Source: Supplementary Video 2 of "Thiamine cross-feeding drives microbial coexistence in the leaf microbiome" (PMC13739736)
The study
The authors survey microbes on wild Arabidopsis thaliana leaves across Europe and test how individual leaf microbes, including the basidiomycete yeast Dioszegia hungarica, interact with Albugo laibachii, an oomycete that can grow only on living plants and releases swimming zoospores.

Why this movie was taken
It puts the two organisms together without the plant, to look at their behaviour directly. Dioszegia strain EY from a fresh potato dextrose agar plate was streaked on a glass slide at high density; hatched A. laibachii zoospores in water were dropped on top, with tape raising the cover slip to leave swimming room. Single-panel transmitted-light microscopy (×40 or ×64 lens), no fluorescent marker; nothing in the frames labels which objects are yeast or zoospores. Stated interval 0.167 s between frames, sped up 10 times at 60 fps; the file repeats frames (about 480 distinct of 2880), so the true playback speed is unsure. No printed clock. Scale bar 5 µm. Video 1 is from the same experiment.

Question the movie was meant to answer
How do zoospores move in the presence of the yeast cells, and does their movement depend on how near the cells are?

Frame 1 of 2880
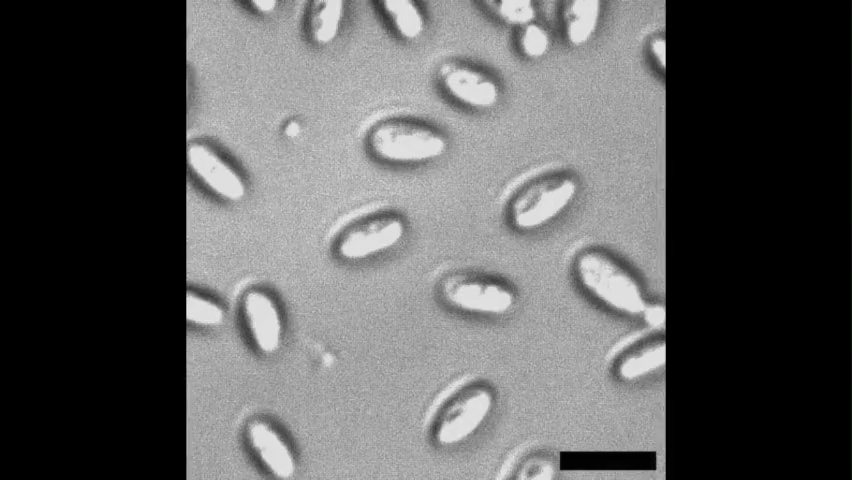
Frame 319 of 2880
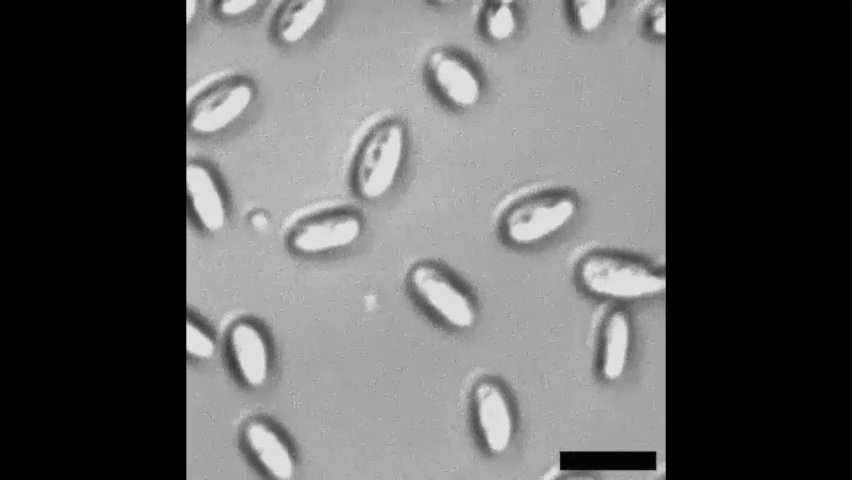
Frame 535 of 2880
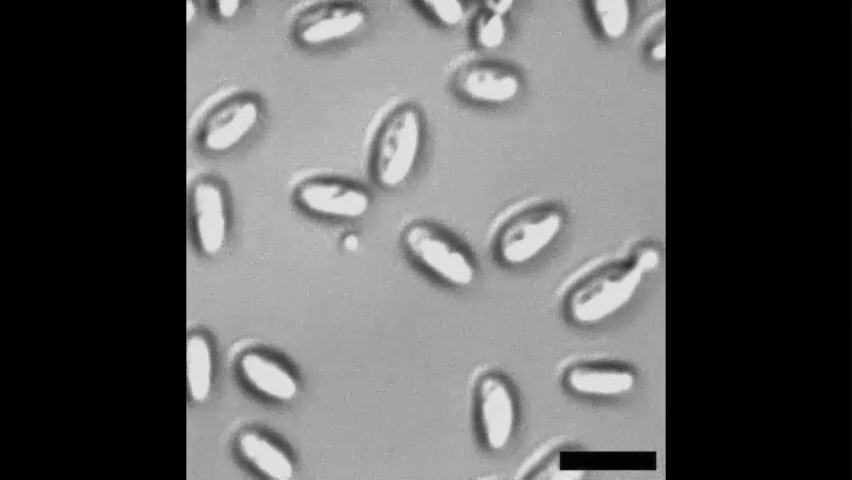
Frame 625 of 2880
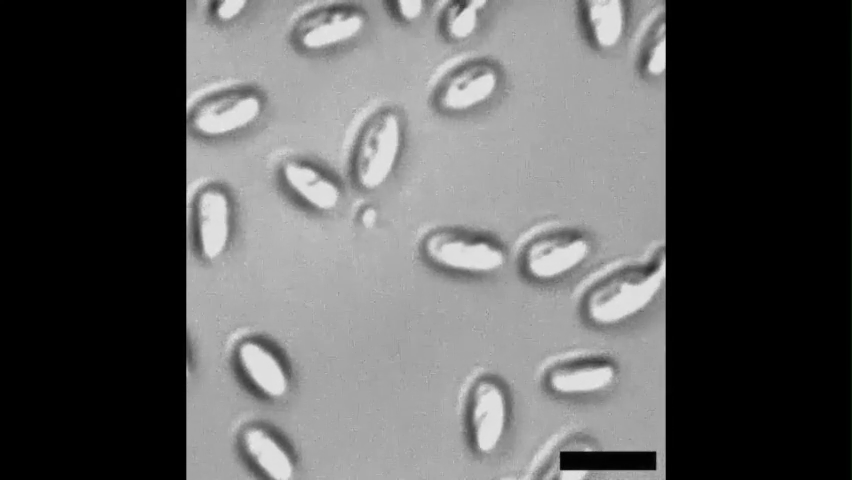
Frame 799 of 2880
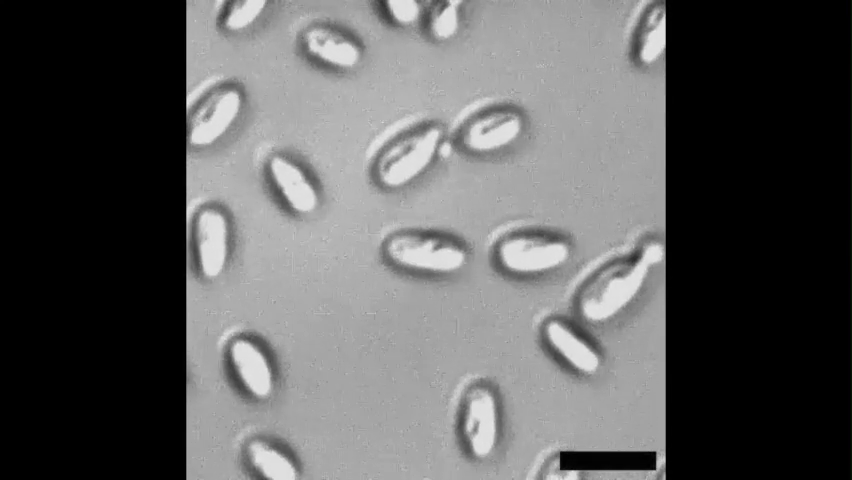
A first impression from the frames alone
The bodies apparently taken for zoospores are under 1 µm across and move like passive particles. Seen: round bodies about 0.8 µm across, smaller than the budding daughter, wander, double back and often fade. My track gives about 0.5 µm²/s, with uncorrelated steps that are alike at every gap from yeast. Established: oomycete zoospores are several micrometres across and swim tens of µm/s or more. Inference: these are either not intact swimming zoospores (bacteria, debris, cell fragments, shed yeast material or detached small buds) or zoospore remnants that have lost motility. In focus they have the same bright core and dark rim as the yeast daughter, so a yeast origin is worth testing. This bears directly on whether the movie can show any effect of yeast distance on zoospores.

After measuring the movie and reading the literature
Supposed zoospores are tiny and drift passively
In four of the paper's six videos, one tracked speck each, the bodies filmed as Albugo zoospores homing on yeast are far smaller than the yeast and wander like passive grains in water; no clear pull toward yeast was found, though a weak one cannot be excluded.

Two things could not be tested: what the bodies are (no label) and how they move without yeast (no control). What follows concerns one tracked body in each of Videos 1-4.

The main body in Video 2 has a core about 0.65 µm across, about 1.2 µm with its dark rim. Yeasts in the same frames are about 5.0 x 3.1 µm. A measured oomycete zoospore, Phytophthora parasitica, is 8.8 x 4.7 µm and swims at 100 µm/s or more, so it would dwarf these yeasts. I found no Albugo laibachii measurement.

I followed that body through half of the movie. Displacement squared grows almost in proportion to time, and successive steps are uncorrelated (-0.05). Yeasts, which cannot swim, obey the same law more slowly. The sevenfold ratio is larger than free spheres would give; settled yeasts near the glass may explain it, but I did not test that. The clock is unsure, yet the diffusion constant is at or below theory for a passive sphere on either reading.

This repeats in 3 of 3 other movies tracked, with step correlations +0.03, 0.00 and -0.004. Videos 5 and 6 show similar bodies, and Video 6 a rod or dumbbell body that looks bacterial, but they were only viewed.

Attraction is less clear-cut. Averaged over all gaps, steps toward yeast are near zero in Videos 1, 2 and 3. Beyond 2-3 µm the average is slightly positive in all four, and in Video 4 reaches about +0.0385±0.016 µm per step when its two far bins are pooled. Only 1.4% of simulated passive walks do as much, or 8.5% of those that end up at the cell. Choosing clips with contact therefore explains part of it, and a weak pull, flow or chance could supply the rest. Close to the cell, where the paper says zoospores turn toward yeast, steps point slightly away in 4 of 4, as bouncing off a surface predicts. Motion is somewhat slower near cells in Videos 1 and 4, as surface drag would give.

The paper reads the videos as movement toward EY cells. I found no tracking, size check or control in the passages read; the main figures were not available. Leaf soak water passed a 40 µm filter, so bacteria and debris could be present.

The first reader's observation stands for the main body. Its caution on identity is fair; bacteria, debris, zoospore remnants and yeast buds remain open. The physics is ordinary: what remains is that these four clips do not demonstrate zoospore taxis.

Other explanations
1. Intact swimming zoospores drawn to yeast (paper). For: suspension was checked for free zoospores; Video 4's body starts about 8.5 µm away and reaches the cell; positive far-gap drift in 4 of 4, nominally 2.4 SE in V4. Against: far smaller than the yeasts, no step persistence in 4 of 4, no approach at close range. A passive walk from that start comes within 1 µm of the cell in 12% of runs. About 0.05.
2. Passive body with weak attraction, flow or sticking. Not excluded below about 0.05 µm/step. In V4 mobility is lower at 0.7-1.2 µm (MSD 0.083 against 0.12-0.15 beyond), and in V1 0.194±0.029 at <0.7 µm against 0.219-0.318 beyond; drag near a surface would do this too. V4's <0.7 µm bin (0.302, n=20) contains suspect positions. About 0.15.
3. Fast swimming hidden between frames. Effective D should be far above thermal; it is at or below thermal for the stated interval. About 0.02.
4. Immotile zoospore remnants, lysed fragments or droplets. Fits size and motion; thin filaments in Video 2 (frames 81, 2596-2626) could be shed flagella or slender bacteria. About 0.15.
5. Shed small yeast buds or fragments. Similar look to the bud; detachment was not seen. About 0.12.
6. Scale-bar error: a twofold error makes bodies about 2 µm; they stay much smaller than the yeasts.
Rivals 2, 4 and 5 overlap with the passive reading.

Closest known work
PMC9068220 (opened, nearest): P. parasitica zoospores, 8.8 x 4.7 µm, flagella 15-20 µm, swimming threshold 100-122.5 µm/s, bursts about 250 µm/s. Same: quantitative tracking of oomycete zoospores. Differs: another genus, truly self-propelled, no yeast.
PMC13739736 (opened): the source; same movies, opposite reading, no trajectory analysis found.
PMC11554144 (abstract only): Phytophthora zoospores change turn rate to glutamic acid; the kind of test missing here.
PMC7870139 (abstract only): another yeast, antagonist of A. laibachii.
No A. laibachii zoospore size found in four searches; the expected size rests on a relative and established knowledge.
Left as new: that 4 tracked bodies in 4 of these 6 videos move passively. Brownian motion of micrometre bodies is itself long known.

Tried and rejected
First trackers jumped to yeast rims or frame edges and were discarded; a check returned nothing. No repeated frames found to fix the clock. Video 1's first track had wrong positions; repeated with low scores removed and only the first 330 kept frames. Video 3's body was lost near kept index 419, and some of its images are faded. "Step size alike at all gaps" does not hold strictly outside Video 2: Videos 1 and 4 hint at slower motion near cells.

